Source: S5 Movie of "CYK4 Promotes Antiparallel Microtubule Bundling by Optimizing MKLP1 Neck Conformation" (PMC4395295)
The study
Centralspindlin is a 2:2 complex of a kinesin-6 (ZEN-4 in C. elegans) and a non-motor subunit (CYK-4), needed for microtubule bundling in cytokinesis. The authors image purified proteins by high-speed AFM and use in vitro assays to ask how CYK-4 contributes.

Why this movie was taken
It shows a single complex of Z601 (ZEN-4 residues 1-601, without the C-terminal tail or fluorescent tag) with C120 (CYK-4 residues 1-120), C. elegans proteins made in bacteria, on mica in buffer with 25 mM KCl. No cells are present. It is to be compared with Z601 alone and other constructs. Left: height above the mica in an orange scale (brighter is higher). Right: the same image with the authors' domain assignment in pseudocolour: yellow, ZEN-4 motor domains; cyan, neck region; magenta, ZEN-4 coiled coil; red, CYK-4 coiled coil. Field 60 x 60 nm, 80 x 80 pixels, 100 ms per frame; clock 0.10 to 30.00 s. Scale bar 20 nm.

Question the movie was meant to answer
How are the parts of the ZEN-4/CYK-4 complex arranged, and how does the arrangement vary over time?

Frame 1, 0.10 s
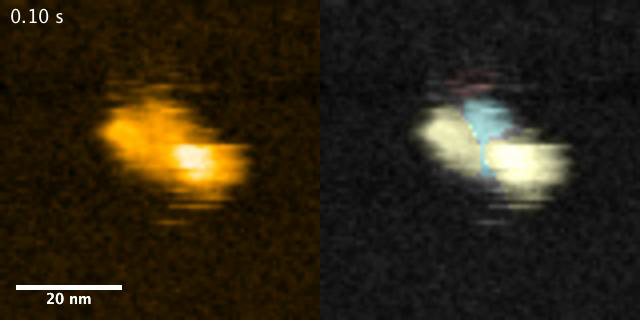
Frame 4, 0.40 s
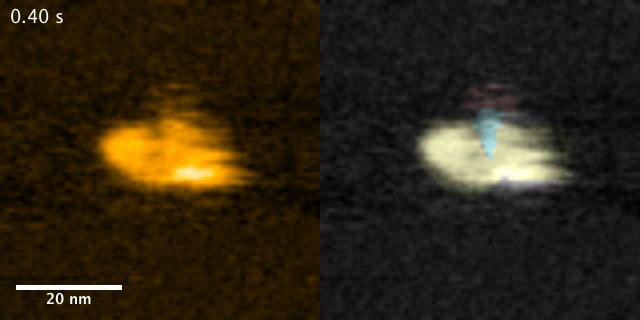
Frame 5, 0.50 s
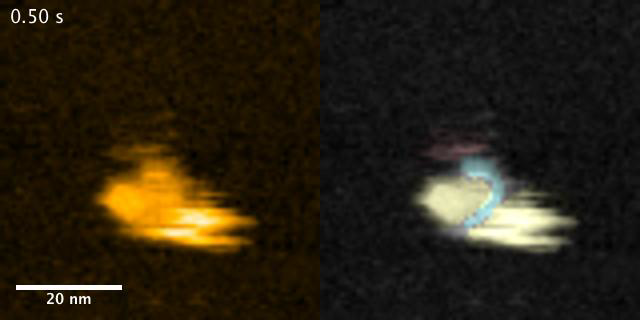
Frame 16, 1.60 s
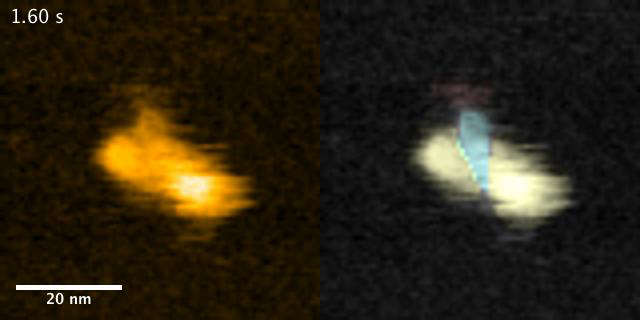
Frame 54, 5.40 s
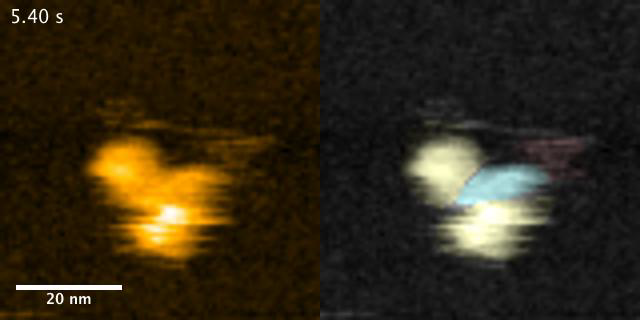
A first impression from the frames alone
The height difference is handed: the higher motor stays on the same side of the CYK-4 axis in every orientation. Going clockwise from CYK-4, the higher motor comes first in the clear sampled frames whether CYK-4 points up (0.10, 7.70 s), sideways (11.70, 17.50 s) or down (25.40, 30.00 s). The asymmetry therefore turns with the molecule, so a fixed scan-direction artefact is unlikely. The notes treat it as broken symmetry or a tilted landing, but a two-fold symmetric complex could also produce it. If the coiled-coil axis lies along the mica and the motors are twisted around it like propeller blades, one motor is up and the other down. Turning the complex over about that axis gives the same picture, so this model predicts the same handedness for every molecule, whichever face lands. A chance tilt predicts a mixture. The twist is my inference. It could matter for how the motors face two microtubules.

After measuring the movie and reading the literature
One motor of this kinesin complex stays higher
In this one molecule the same motor stays about half a nanometre taller whichever way the molecule turns (287 of 296 frames), but too few other molecules can be read to tell a built-in twist from one molecule keeping its pose on the mica.

Whether this height difference is built into the complex cannot be settled here. The deciding tests, rotated or retraced scans and a blind count in many labelled molecules, could not be run, and the checks on unlabelled molecules disagree with each other.

The observation itself is right. In this one molecule the motor met first going clockwise from CYK-4 is the higher in 287 of 296 scorable frames, and in 276 of 280 where CYK-4 is coloured. The difference is about 0.6 nm on a nominal scale. It holds in all eight directions that the molecule points, and whichever motor is scanned first. A fixed scan artefact is therefore very unlikely.

These frames are one molecule. If it never turns over, its high side must follow it round, whatever its structure. Only other molecules can reveal a twist. I aligned and averaged unlabelled molecules and judged the arm by eye. Seven of ten are clockwise and three counter-clockwise, which chance would often give (p = 0.34); for the same construct it is three to two. S7 panel 3 is counter-clockwise in all 112 aligned frames. Taken at face value, that breaks the rule that every molecule has one hand.

Two checks limit this refutation. A label-free comparison with the mirror image leaves panel 3 undecided and disagrees with my arm scoring in three molecules. An automatic arm finder failed on this movie, its control. In addition, the three C. elegans complexes whose CYK-4 is coloured by the authors, S5, S4 and the stills of Fig 6A, are all clockwise. Three is too few, but it keeps a bias possible. In the other direction, a coloured human molecule shows no clear side (89 of 150 frames), and a ZEN-4 dimer without CYK-4 leans weakly the other way.

A plain cause is available. In this movie the higher motor is almost twice as rough between scan lines as the lower, in 97% of frames, but hardly rougher along them. A motor held loosely above the mica beside one held flat would look like this. Panel 3 pairs high with rough too; four other panels do so only weakly. The loose-motor pose is inference, not a measurement.

The source paper plots higher and lower heights in one molecule (Fig 6C) and proposes two-fold symmetry, but does not report the side. What is added is that the side stays fixed in one molecule. I give a single lasting pose about 70%, and a true bias in hand about 18%.

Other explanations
(1) Twist about an in-plane two-fold axis, giving one hand. For: 7 of 10 molecules by arm direction; three of three labelled C. elegans CYK-4 complexes, including four Fig 6A stills before dissociation read by eye. Against: three counter-clockwise molecules; 7/10 p=0.34, 7/9 p=0.18 and 8/10 p=0.11, none significant; for Z601/C120 alone 3 v 2. Same hand in every molecule about 6%; any real bias, including that, about 18%. 
(2) A lasting difference between the two motors of this molecule (nucleotide, damage). Fits the constant side and cannot be separated from pose. About 10%. 
(3) Fixed scan-direction artefact. Sign is the same in all eight orientations. Under 2%. 
(4) Colouring bias. In this movie the uncoloured aligned map shows the same asymmetry. Unlikely. 
(5) Lobes misread in unlabelled molecules. A real weakness: arm scoring and mirror test disagree for S7 Z601/C120 panels 2 and 3 and Z775mAG/C120 panel 1. It could move the count either way.

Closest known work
PMC4395295 (opened; source) is nearest: higher and lower heights plotted, two-fold symmetry proposed; what is left as new is only that the higher side stays fixed to the CYK-4 axis through rotation in one molecule. PMC7876049 (opened, passages): left-handed helical bead motion by MKLP1, less persistent with CYK-4; chirality of stepping, not of height on mica. PMC12643347 (opened, passages): chiral DNA origami lands on mica in two mirror-image orientations; shows that landing can set apparent hand, in another object. PMC5394238 (not opened, abstract): Zen4 motor crystal structure in the apo state.

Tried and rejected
- Automatic arm finding (farthest point of a low contour) failed its control: on this movie it found a motor, not the arm. It agrees with my arm in panels 2, 3 and 4 but is not counted. 
- Label-free mirror matching: of ten other molecules, five fit this movie's hand better (one barely, panel 3), four its mirror, one undecided. It disagrees with arm scoring for three, and mobile mAG tails confuse it, so it cannot settle single molecules. 
- S9 coloured human molecule: 89/150, mean -6.2, SD 38.8: unresolved. Z601 without CYK-4, axis taken opposite magenta: clockwise higher in only 32/127, small mean -4.9: no support for a common hand. 
- S7 Z601/C120 panel 4: CI includes zero, side drifts (66% then 16%); panel 2 is weak. 
- First segmentation split half the frames; first S7 alignment hit its rotation limit. Both redone. 
- Z775mAG/C120 panel 2 left out: arm unclear. About half of consecutive S7 frames are near-duplicates. Arms were placed by eye, not blind. 
- Searches found no report of this handedness.

